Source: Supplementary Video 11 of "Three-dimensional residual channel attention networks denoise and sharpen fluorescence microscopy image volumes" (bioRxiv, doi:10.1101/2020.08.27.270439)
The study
The authors adapt a residual channel attention network (RCAN) to 3D image volumes and test it on fixed and live cells. For this part, the network was trained on fixed, physically expanded U2OS cells: deconvolved expansion images served as ground truth, paired with digitally degraded copies.

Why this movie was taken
To apply the trained network to living cells. Live human U2OS cells express fluorescent Tomm20 (mEmerald-Tomm20 in the video caption, EGFP-Tomm20 in the main text), which marks the outer mitochondrial membrane. Brighter grey means more signal. Volumes were taken by instant structured illumination microscopy (iSIM). This is a magnified axial (side-on) view of one region. Bottom: deconvolved iSIM, the network's input. Top: RCAN, the network's computed prediction from the same data, not a separate recording. The printed clock runs from 0 to 1197 s over 20 frames, about 63 s apart if evenly spaced; the caption says volumes were taken every 10 s. Scale bar 2 µm.

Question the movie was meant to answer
How do the input and the network's prediction compare in side views of mitochondria in a living cell over time?

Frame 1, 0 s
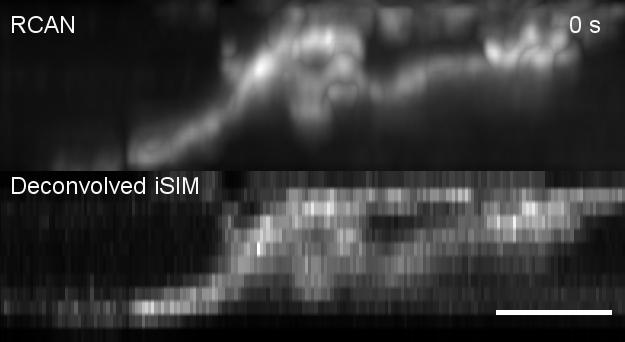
The mitochondria of a living U2OS cell are seen here from the side through Tomm20, a receptor of the TOM complex that recognises proteins for import. Because Tomm20 sits in the outer membrane, the signal outlines the organelle, and a mitochondrion cut across should look like a hollow ring. In cultured cells, these tubules are typically a few hundred nanometres wide, travel mainly along microtubules, and continually fuse and divide. The printed clock steps by 63 s, but volumes were probably 10 s apart: the caption says so, and Supplementary Video 10 shows the same 20 volumes timed 0–190 s. Clock values here therefore serve as frame labels.

At the start, the mitochondria are spread over about 2.5 µm of depth. One elongated mitochondrion, or several end to end, climbs obliquely into a crowded cluster; beyond it, a gentler slope leads to a second cluster. From above, this strip lies beside the nucleus, seen as an unlabelled void, and the oblique mitochondrion's low end is a rounded tip facing it. Several small mitochondria crowd beside its far part. The side view appears to project a strip about 2 µm thick, so neighbours overlap. Which side faces the coverslip is not stated.

Both panels show this layout, so it is well supported. Only the prediction draws rounded, partly hollow profiles in the first cluster, one about half a micrometre across. That suits an outer membrane around a matrix, but the input's depth steps of about 0.25 µm do not resolve the outline. A single frame cannot show fusion, division or transport.

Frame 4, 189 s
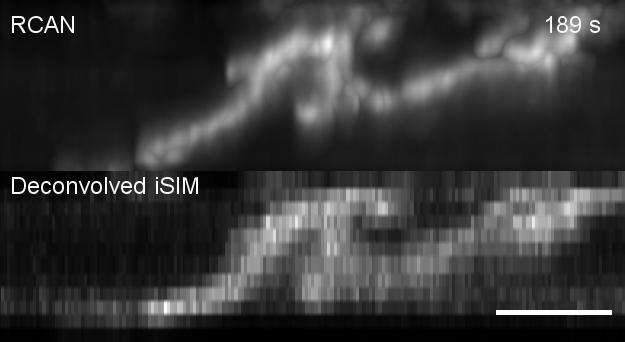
The mitochondria in the first cluster rearrange within three volumes, probably about 30 s. The crowded profiles give way to an arch, with a steep limb descending beyond a dim gap. The input shows the gap and limb too, so the opening is probably real, though mitochondria lying side by side within the projected strip can frame such a gap together. The long oblique mitochondrion also begins to sag: its middle shifts about 0.2–0.3 µm toward the cluster by 189 s in both panels, while its tip, about 0.15 µm farther in, keeps its depth. The rest of the cell does not drift, so this is a local bend.

Mitochondria high in the cell between the two clusters leave the strip or drop below detection, mostly by the next volume: the upper signal there shortens in both panels and does not return. They probably slid sideways along microtubules or were pulled by neighbours, rather than being lost.

The sloping mitochondrion between the clusters looks nearly continuous at 63 s, then beaded by 189 s. Fission could do this, but so could constriction, overlap of tubules along the line of sight, or the network's interpretation, since the input resolves no clear breaks. The hollow profiles seen at the start do not persist recognisably, so they cannot be followed as individual mitochondria.

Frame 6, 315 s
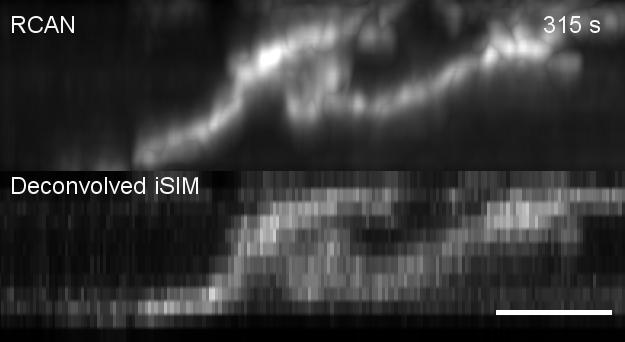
The mitochondria in the first cluster keep reshaping from one volume to the next, probably every 10 s or so. At 252 s the prediction turns the arch into a nearly closed oval, roughly 1 µm wide and taller than that. By 315 s its interior has filled in, leaving an upper sloping mitochondrion above a dimmer cup. The oval is too wide for a typical tubule's cross-section. Because the view projects a strip about 2 µm thick, and several mitochondria crowd together here when seen from above, neighbours around a gap are the likeliest source; a true loop or swelling remains possible. The input supports the gap and its filling, but not a closed rim. Small shifts of overlapping tubules could produce the whole sequence without fusion.

The long oblique mitochondrion keeps its low stretch while its upper climb swings back about 0.2–0.3 µm toward the low end, leaving a steeper rise in both panels. Its upper shoulder brightens, probably where membranes overlap or turn along the line of sight.

The mitochondrion between the clusters becomes smoother and more continuous again in the prediction, which weakens fission as the reason for its beading; transient constriction, changing overlap or variable prediction fits better.

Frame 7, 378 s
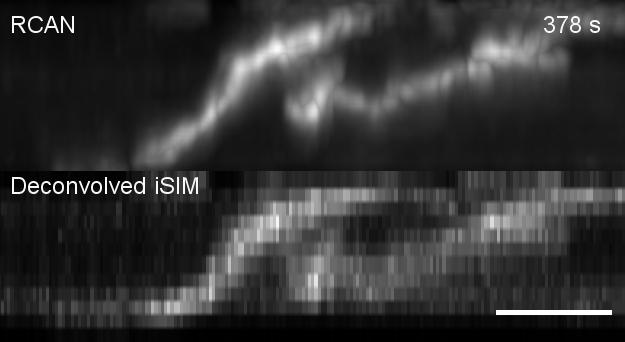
The long oblique mitochondrion partly straightens, undoing much of the bend seen at 315 s. Its low stretch shortens and its climb shifts about 0.2–0.3 µm toward the low end in both panels within one volume interval, although only the prediction draws an even slope. Its tip and the cup beneath the first cluster stay nearly in place, and mitochondria elsewhere in the cell do not drift. Pulling by motors or by the surrounding cytoskeleton could straighten a flexible tubule this way. The bright shoulder spreads into more even Tomm20 signal, fitting membranes that no longer overlap there rather than a change in Tomm20 amount.

The cup now stands apart as a compact profile, with only faint signal linking it to the mitochondrion above. The input also brightens low in the cup, but its depth steps cannot show whether a connection was cut, so fission remains unproven. The second cluster shifts about 0.2 µm toward the first.

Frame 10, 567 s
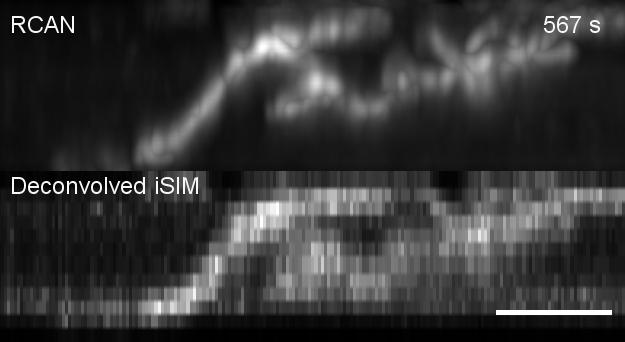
Mitochondria in both clusters spread out of their compact arrangements while the tip of the long oblique mitochondrion stays put, pointing to local movement rather than drift of the cell. The oblique mitochondrion goes on straightening: its climb shifts a further 0.2–0.3 µm toward the low end in both panels, mostly by 504 s. The cup under the first cluster opens into a V, then becomes an oblique profile whose free end reaches about 0.3–0.4 µm toward the low end; the input widens there too. Faint Tomm20 signal again links it to the shoulder above. Seen from above at 567 s, a short mitochondrion lies alongside the long one here, so the link may be overlap rather than a shared membrane.

The second cluster changes mainly after 441 s: a limb drops beneath it by 504 s, and by 567 s arms diverge from a bright centre. The input supports the lower limb and one rising arm, but cannot tell a branch made by fusion from tubules crossing. Motor pulling or shifting overlap in the projected strip could produce either.

The high mitochondrion beyond the shoulder extends about 0.3 µm toward the second cluster in both panels. Beading returns between the clusters in the prediction, without clear breaks in the input, so fission there remains unproven.

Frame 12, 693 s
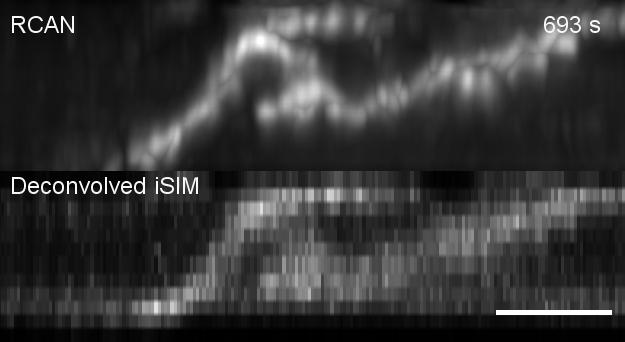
The second cluster loses its diverging arms and settles into a slope that runs on from the mitochondrion between the clusters. Its arm on the side toward the first cluster shortens to a bright spot by 630 s and is gone by 693 s. The input shows the same brief brightening and loss, so this is probably real. A tubule crossing the slope and then sliding away or retracting fits better than a stable branch, although a branch pulled aside cannot be excluded.

The high mitochondrion separates from the shoulder mainly after 630 s, as its Tomm20 signal narrows toward the uppermost depth in both panels. The shoulder now hooks down toward the cup in the prediction, around a gap about 0.6 µm wide, so an arch returns. Seen from above at 693 s, a short mitochondrion lies beside the long one with a darker line between them, so the arch probably combines two neighbours overlapping along the line of sight, although a connection at one end cannot be excluded. The prediction also joins the cup to the tubule between the clusters, but the input shows only diffuse signal there, leaving contact or fusion unproven. The tip of the oblique mitochondrion stays within about 0.15 µm, again favouring local movement over cell drift.

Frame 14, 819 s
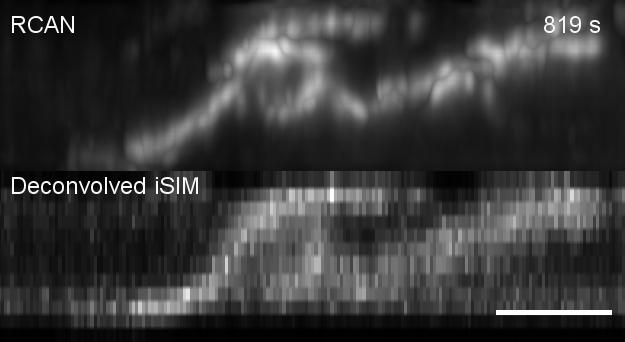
The mitochondria in the first cluster turn the arch into an oval about 1.4 µm across. The cup's free end fades and draws back while its far side steepens to meet the shoulder, mainly after 756 s. The input supports that steep far limb but shows diffuse signal inside and no closed rim. From above at 819 s, a short mitochondrion still runs beside the long one with a darker gap between, so neighbours shifting past each other fit better than a fused ring; swelling is also less likely because the parts were separate beforehand.

The tubule between the clusters, smooth at 756 s, appears broken in the prediction by 819 s, with its ends at different depths. The input retains diffuse signal there, so fission is unproven; bending or a change in overlap could give the same step.

The limb hanging under the second cluster shortens by 756 s, leaving only a faint stub by 819 s, and the cluster's signal shifts toward the upper end of the slope in both panels. The highest signal beyond it then fades, probably as mitochondria slide away. A small body also appears against the low-end side of the climb by 819 s; from above, another mitochondrion now reaches into the strip there. The oblique mitochondrion's tip again barely moves, so these remain local rearrangements.

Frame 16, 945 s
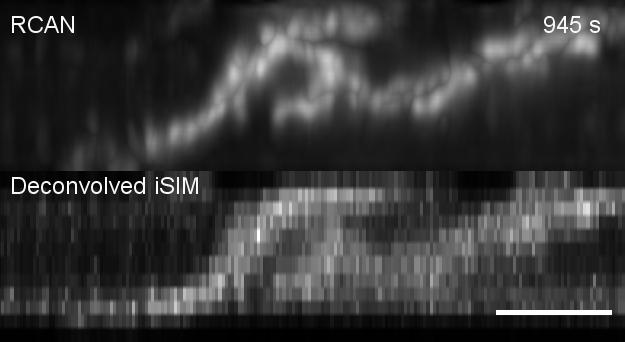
The first cluster opens its oval by the next volume, which argues against a stable fused ring. By 882 s the cup's free end extends toward the low end and a dark gap separates it from the oblique mitochondrion in both panels. By 945 s it curls back under the shoulder as an open hook; the input keeps the gap but not the hook's edge. Two neighbours shifting in the projected strip, or one flexible tubule swinging, could do this; from above, the boundary between the mitochondria is not clear at 945 s.

The oblique mitochondrion's climb broadens into two strands at 882 s, and the input widens at mid-height too. From above, another mitochondrion has reached the same place, so crossing or lying alongside explains this better than a lengthwise split. The oblique mitochondrion's tip, which had wavered by only about 0.2 µm, moves toward the cluster over both intervals, by about 0.3 µm in all. The second cluster's far end barely shifts and the rest of the cell does not drift, so this is local pulling or retraction of the tip.

Between the clusters, the depth step seen at 819 s disappears in the prediction as the tubule's near end comes to lie lower. This favours bending over fission, although continuity remains unproven: the input shows only diffuse signal there.

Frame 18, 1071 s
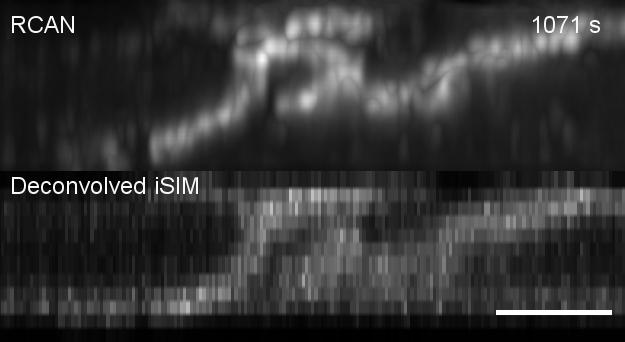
The long oblique mitochondrion bends again. Its tip moves less than 0.1 µm while the climb shifts roughly 0.2–0.4 µm toward the first cluster, leaving a gentle low stretch and a steep rise, already visible at 1008 s. Both panels show this. The companion view from above shows the tubule curving sideways near its tip as well, so it is truly bending rather than shifting through the view. Local pulling on a flexible tubule fits; the cell as a whole does not drift.

The hook under the shoulder keeps its open side and gap throughout, making it one of the longer-lasting arrangements here, although that is probably only about 30 s. Its far side spreads toward the second cluster. At 1008 s Tomm20 signal also appears high above the low-end side of the shoulder in both panels, then weakens by 1071 s, probably as a mitochondrion passes through the strip.

The prediction joins the hook to the tubule between the clusters at 1008 s, then separates them at 1071 s. The input stays diffuse there, so neither fusion nor fission is shown. The second cluster thins into a smoother slope with a limb hanging at its lower end; the input supports both, but not whether the limb is a branch or a crossing tubule.

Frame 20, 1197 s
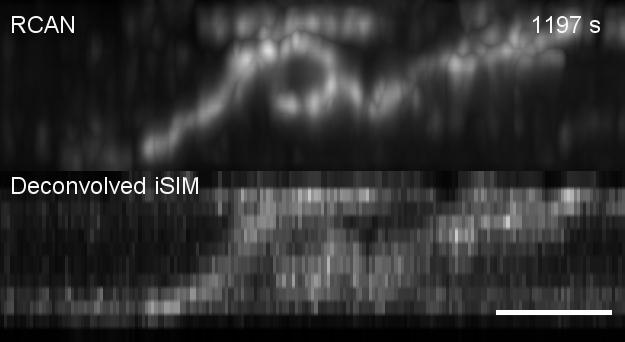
The hook beneath the shoulder curls into a C, then by 1197 s into a nearly closed loop about 1.1 µm across, with a notch toward the low end. The input keeps a dim interior but no clear rim. From above at 1197 s, a short mitochondrion lies parallel to the long one at this position, with a dark gap between them along most of its length. The loop is therefore probably two neighbours overlapping in the projected strip, one forming its lower side, rather than one tubule closed on itself; a join at one end remains possible. A limb between the loop and the tubule between the clusters now looks separate in the prediction, perhaps because overlapping mitochondria slid apart.

The oblique mitochondrion straightens again across both intervals: its climb shifts about 0.2–0.5 µm toward the low end in both panels while its tip moves back by less than 0.2 µm. Such repeated bending and recovery, probably over tens of seconds, fits fluctuating local pulling. Tomm20 signal high in the cell extends back over the low-end side of the shoulder, probably as a mitochondrion slides into the strip.

The second cluster loses its hanging limb by 1134 s, favouring a crossing or retracting tubule over a stable branch. Its slope then broadens, with two strands in the prediction; the input confirms the broadening, but not separate strands.

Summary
Mitochondria in this living U2OS cell rearrange locally while the network keeps its overall layout. The printed clock reaches 1197 s, but the caption and Supplementary Video 10, which shows the same 20 volumes, indicate 10 s intervals and about 190 s in all; clock values below are frame labels. Tomm20 marks the outer membrane; in cultured cells generally, such tubules are moved by motors, mainly along microtubules, and fuse and divide. At 0 s, an oblique mitochondrion, its rounded tip facing the nucleus, climbs about 2 µm in depth into a crowded cluster, and a gentler slope leads to a second. The first cluster becomes an arch by 189 s, a nearly closed oval at 252 s in the prediction, a filled profile by 315 s, an arch around a gap at 693 s, an open hook by 945 s and a nearly closed loop by 1197 s. The oblique mitochondrion sags by 189 s, straightens from 378 to 567 s, bends again by 1071 s and recovers by 1197 s. Its climb moves 0.2–0.5 µm at a time, while its tip stays within about 0.4 µm and the cell does not drift. The second cluster gains and loses limbs. Bending, sliding and changing overlap within a projected strip about 2 µm thick, probably driven by local pulling, explain most changes; neither fusion nor fission is demonstrated.

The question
Partly answered. Both panels agree on the large-scale biology: the oblique mitochondrion, the gaps, the two clusters and their shifts. The prediction draws thinner tubules and distinct outlines where the input shows diffuse signal in depth steps of about 0.25 µm, most clearly the arch at 693 s, hook at 945 s and loop at 1197 s. The input supports their gaps. It does not confirm closed rims, beads, breaks or contacts, and some of these change between frames. The predicted view from above shows neighbouring mitochondria side by side where the arch and loop appear, so these outlines need not be single organelles. The movie shows sharper predicted side views over time, but without an independent high-resolution view of this cell it cannot show how accurate the fine detail is.

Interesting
First, the oblique mitochondrion bends and recovers repeatedly, probably within tens of seconds, while its tip moves less than its climb. The tip may be tethered, perhaps to the cytoskeleton or ER. Confidence is high for the motion, low for the tether. Imaging microtubules, actin and ER, then depolymerising each filament system, would test it.

Second, a hook persists from 945 s and becomes a loop about 1.1 µm across by 1197 s. Two overlapping mitochondria are the likelier cause, since a short one lies beside the long one, with a dark gap between, seen from above at 1197 s. A true lasso or ring, forms linked to stress in other cells (PMC12377718), is less likely but not excluded. Confidence is moderate. Photoactivating a matrix protein would test continuity; a membrane-potential dye would test stress.

Third, tubules look more beaded late in the prediction, as noise in the input rises and specks appear in the predicted background. Constriction or clustered Tomm20 is possible, but a network response to noise is at least as likely. Confidence is low. Labelling Drp1 and ER, and comparing predictions with expansion of the same cell fixed after imaging, would help.

